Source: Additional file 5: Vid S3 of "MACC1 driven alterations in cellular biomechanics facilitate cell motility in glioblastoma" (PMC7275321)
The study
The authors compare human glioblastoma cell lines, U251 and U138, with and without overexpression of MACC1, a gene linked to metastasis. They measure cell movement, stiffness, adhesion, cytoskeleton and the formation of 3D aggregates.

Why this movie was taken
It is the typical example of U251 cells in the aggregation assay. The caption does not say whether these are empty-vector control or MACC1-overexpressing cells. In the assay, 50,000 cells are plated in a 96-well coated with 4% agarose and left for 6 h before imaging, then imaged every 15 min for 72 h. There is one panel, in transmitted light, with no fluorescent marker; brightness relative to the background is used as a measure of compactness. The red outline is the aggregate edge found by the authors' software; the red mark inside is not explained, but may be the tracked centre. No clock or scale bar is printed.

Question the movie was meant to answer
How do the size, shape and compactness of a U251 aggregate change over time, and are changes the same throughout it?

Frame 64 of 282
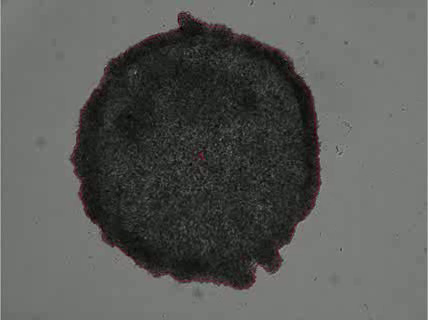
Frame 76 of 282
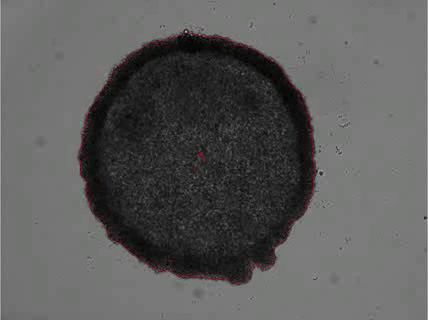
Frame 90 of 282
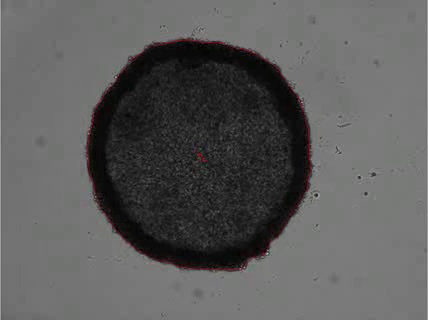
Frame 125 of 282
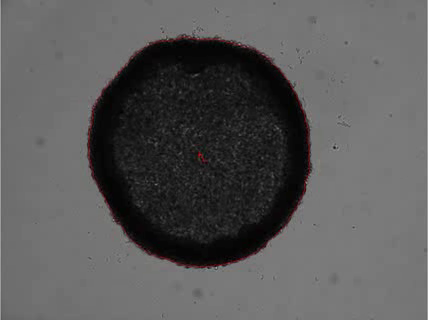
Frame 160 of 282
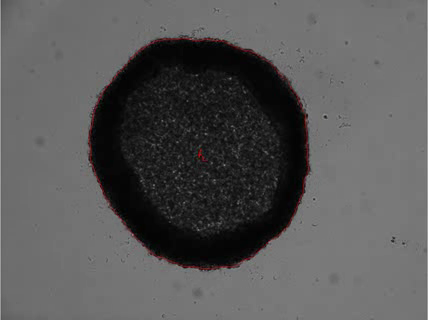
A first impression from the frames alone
The middle spreads outward while the cuff closes on it, and the middle darkens rather than thins. Seen: outer size is nearly constant. Grains of the middle drift outward in all directions (about 8% between frames 90 and 125 in the notes, with more before and after), while the cuff's inner border moves inward against them. The middle also darkens by nearly a fifth before levelling off. Known: a sheet contracting as a whole should draw its grains together, and a sheet that only stretches should thin and pass more light. Inference: cells may be drawn into a contracting cuff while the middle is replenished by growth or deepening. Alternatively, the sheet may be curling into a cup or lens that magnifies the grain pattern. Outline area alone hides this counter-flow.

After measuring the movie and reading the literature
Tumour clump's middle shrinks, then spreads again
In 3 of 3 filmed U251 glioblastoma clumps, the visible grain pattern of the middle first shrinks and then spreads by about 40-55% in area, its grains disappearing at the edge of the dark rim, although two-dimensional images cannot show whether this is true cell movement or why it happens.

No depth imaging or labelled cells exist here, so the cause of what follows is untested.

U251 glioblastoma cells on agarose start as a broad sheet that shrinks and grows a dark rim. The paper calls this outside-in aggregation and follows outline, brightness and rim share, not movement inside.

Tracking the grain pattern of the middle shows a reversal in 3 of 3 U251 aggregates: the main movie and both panels of Vid S4. In the main movie the middle contracts with the outline to 0.72 of its initial linear scale at frame 69, then spreads, fastest around frames 110-130, and all but stops by about frame 160. The total gain is 39% in area, against 55% in the control panel and 47% with MACC1. It therefore occurs with and without MACC1, though one aggregate of each cannot show a difference. The same measurement recovers the visible early contraction and gives near zero late in the movie. Grain paths converge, diverge and end at the rim's inner border. Two U138 aggregates only contract while their texture can be read, then become too dark to test.

Several measurements went against the first reading. The rim's mean inner border closes during fast spreading in only 1 of 3; in the others the countermotion is of grains relative to the border. Marked darkening occurs in 2 of 3, and the main movie brightens later with almost no strain. 'Spreads without clearly brightening' is the safer statement.

Others leave the cause open. At peak spreading the outer zone is still or moves outward in 3 of 3, which speaks against a pulling cuff; but earlier in the control panel the edge moves inward while the middle spreads weakly, which would suit one. Grains appear to slow inside the cuff in 3 of 3, so material may collect there, but those pixels are very dark. The still point of the flow does not separate tissue movement from an optical effect. One outer knob seems to end up at the rim's inner border; its identity was not traced.

I put real cell movement at about 80%, with a rolling edge (lower layer outward, upper inward) the leading mechanism at 40%, then relaxation or growth 20%, cuff pulling 15% and an optical effect 20%.

The nearest opened paper describes circulation in aggregates confined on an adhesive surface. What is left as new is the reversal without an adhesive surface, within a limited search. Light-sheet tracking of sparse nuclei would decide: rolling predicts inward-moving cells above outward-moving ones, relaxation predicts outward motion at all depths, and a lens predicts none.

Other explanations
(a) Relaxation, swelling or growth of the middle, about 20%. For: outer radius rises around or after the fast phase (EV 88.2 -> 92.2 px, frames 181-261; MACC1 106.3 -> 109.8, 101-141), but barely in main (114.0 -> 114.7); the outer zone moves outward clearly only in MACC1. Against: EV spreading begins while its outline still shrinks; growth would not be expected to stop abruptly. 
(b) A contracting cuff draws the middle outward (first reader's idea), about 15%. For: material appears to collect in the cuff; in EV frames 116-136 the edge zone moves inward (-1.3 to -2.5 px per 10 frames) while the middle spreads weakly (0.2). Against: at peak spreading the outer zone is still or moves outward in 3 of 3; the middle does not brighten. 
(c) Lens magnification, refocus or a changed light path as the sheet cups, about 20%. For: no depth data; grain contrast rises 0.21 -> 0.32; no marker of known size; the still point does not settle it: it lies 14-20 px from the aggregate centre and 19-33 px from the image centre, nearer the aggregate in 2 of 3 and equal in EV. Against: grains vanish at the border; the pattern changes more while moving than while static (0.33 after warping over 40 frames in main against 0.73), though an altered light path could do this too. 
(d) Codec, drift or zoom, <5%: same flow in two encodings, dust still in the main movie and MACC1 panel.

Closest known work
Nearest opened: PMC11285874, Yousafzai 2024, adherent aggregates on confining micropatterns; PIV shows outward motion at the base, retrograde inward motion above, and internal circulation. Same: an outward layer within a nearly fixed outline. Different: integrin-based migration on an adhesive substrate drives it, and its transmitted-light flow is inward; here agarose is non-adhesive, transmitted-light flow is outward, and it is one reversal after contraction. Left as new: contraction followed by re-expansion of the visible interior in 3 of 3 non-adherent U251 aggregates. 
PMC6018151 (opened): contracting actomyosin sheets densify first at the edge and buckle; the outward flow there is solvent, not network. 
PMC6361217 (opened): spheroid formation phases from projected area; no internal motion in the passages read. 
PMC5931581 (abstract only): detached HCT-116 sheets curl into spheroids under shaking. 
PMC10419262 (abstract only): spheroids in concave agarose wells. 
Frasca 2014 is cited in the supplement; not opened.

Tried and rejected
Grain width and peak density as tests of magnification versus stretch: resolution-limited, and peak density failed its early-contraction control. Mass balance from optical density: rejected, brightness changes late with little strain. Still-point position as a test of optics: run in all 3 aggregates, indecisive; my earlier statement that the flow is centred on each aggregate was too strong and is withdrawn. Motion inside the cuff: measurable but weak. U138 as a negative control: contraction seen in 2 of 2, then too opaque. The first warp test returned no output and was rerun with fewer points. Ten searches found no report of interior re-expansion in non-adherent tumour aggregates; they covered open titles and abstracts only.

